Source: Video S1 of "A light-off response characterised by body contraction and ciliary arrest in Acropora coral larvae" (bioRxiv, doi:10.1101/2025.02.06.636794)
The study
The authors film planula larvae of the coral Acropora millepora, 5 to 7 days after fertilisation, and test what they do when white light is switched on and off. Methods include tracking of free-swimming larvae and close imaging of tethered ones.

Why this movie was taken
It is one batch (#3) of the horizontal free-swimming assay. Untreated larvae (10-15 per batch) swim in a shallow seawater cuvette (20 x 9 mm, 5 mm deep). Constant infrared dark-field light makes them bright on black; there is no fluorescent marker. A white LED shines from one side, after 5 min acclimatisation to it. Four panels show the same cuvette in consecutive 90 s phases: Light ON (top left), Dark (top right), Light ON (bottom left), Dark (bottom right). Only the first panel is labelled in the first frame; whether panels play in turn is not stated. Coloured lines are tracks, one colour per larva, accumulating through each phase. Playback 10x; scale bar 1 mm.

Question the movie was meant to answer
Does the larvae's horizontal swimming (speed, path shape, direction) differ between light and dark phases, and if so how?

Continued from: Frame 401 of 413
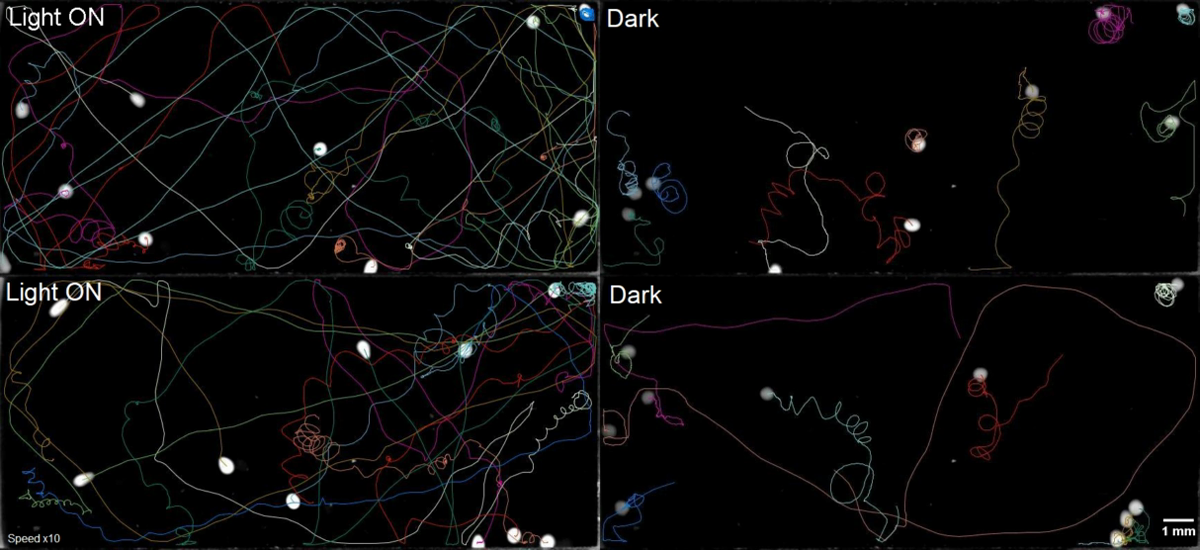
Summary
Planulae swim by ciliary beating, and light appears to set how far that beating carries them horizontally. One frame is about one second. Under the first light phase (about 0-90 s) most of the ten larvae made long runs, at up to roughly 1.8 mm/s, broken by knots of coiling; about half were in a slow spell just before the light went off. In darkness (about 90-180 s) the same animals stayed in local loops, zigzags and creeping. When light returned, most resumed travel only after about 30-50 s, several by opening coils into waves and then straighter runs. Nearly all had travelled by about 270 s. The second darkness (about 270-360 s) trapped them again, some only after long early runs; in its last 42 s every larva finished within about 1.3 mm of where it had been. From frame 364 the movie is a held summary.

Opsin-bearing cells probably start the response. Lower thrust or ciliary arrest and body contraction, both seen in this study's tethered larvae after dimming, probably contribute to the collapse. Stronger turning bias and steeper posture could add to it, and this view cannot apportion them.

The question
Yes, swimming differs between phases. Light favours fast, long, straighter or wavy paths, while darkness favours slow, curled, confined ones. The movie answers this clearly for travel and path shape in this batch: frame 149 contrasts the first light and dark phases, frame 235 shows recovery, which argues against fatigue, and frame 363 shows the second collapse. Horizontal speed also differs: the batch averaged roughly 0.5 mm/s in the first light phase and 0.65 mm/s once recovered in the second, against about 0.1 mm/s once settled in the first darkness and 0.05 mm/s late in the second. Vertical swimming would look slow from above, so this is not full swimming speed. Direction is answered only partly: runs go both ways along the cuvette, which favours a change in activity over steering, as in *Acropora tenuis*, which shows no directed movement relative to the light source (PMC7572417). The lamp's side is unknown and ten larvae cannot exclude weak phototaxis.

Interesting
1. The response is slow and staggered in both directions. Most larvae needed about 30-50 s to resume travel, and one kept touring until about 33 s into darkness. *A. tenuis* also slows to a minimum 30-40 s after a light drop, then recovers (PMC7572417); no recovery appears here within 90 s. This suggests a decaying internal state, perhaps neuropeptide or second-messenger based. The lag is clear; the mechanism is a guess. Longer dark periods, with and without signalling inhibitors, would test both persistence and mechanism.

2. Larvae are rounder in the dark: about 45% of bodies look clearly oval under sustained light, about 10% in settled darkness. Round bodies are slightly wider than the short axis of ovals, which suggests contraction rather than tilt alone, though larvae only about 15 pixels wide make this weak. Coils also open into waves before straight runs, and one dark larva straightened without speeding up, so turning and thrust may be controlled separately. Synchronised top and side tracking at higher magnification would distinguish these.

3. Individuals differ: one corner larva barely travelled for nearly three phases, then only coiled about 1 mm out along the wall, and some larvae paused under light. The corner larva could be less light-sensitive, developmentally different, or trapped by walls. I am unsure which. Repeated trials of single, identified larvae in a wider dish would tell.

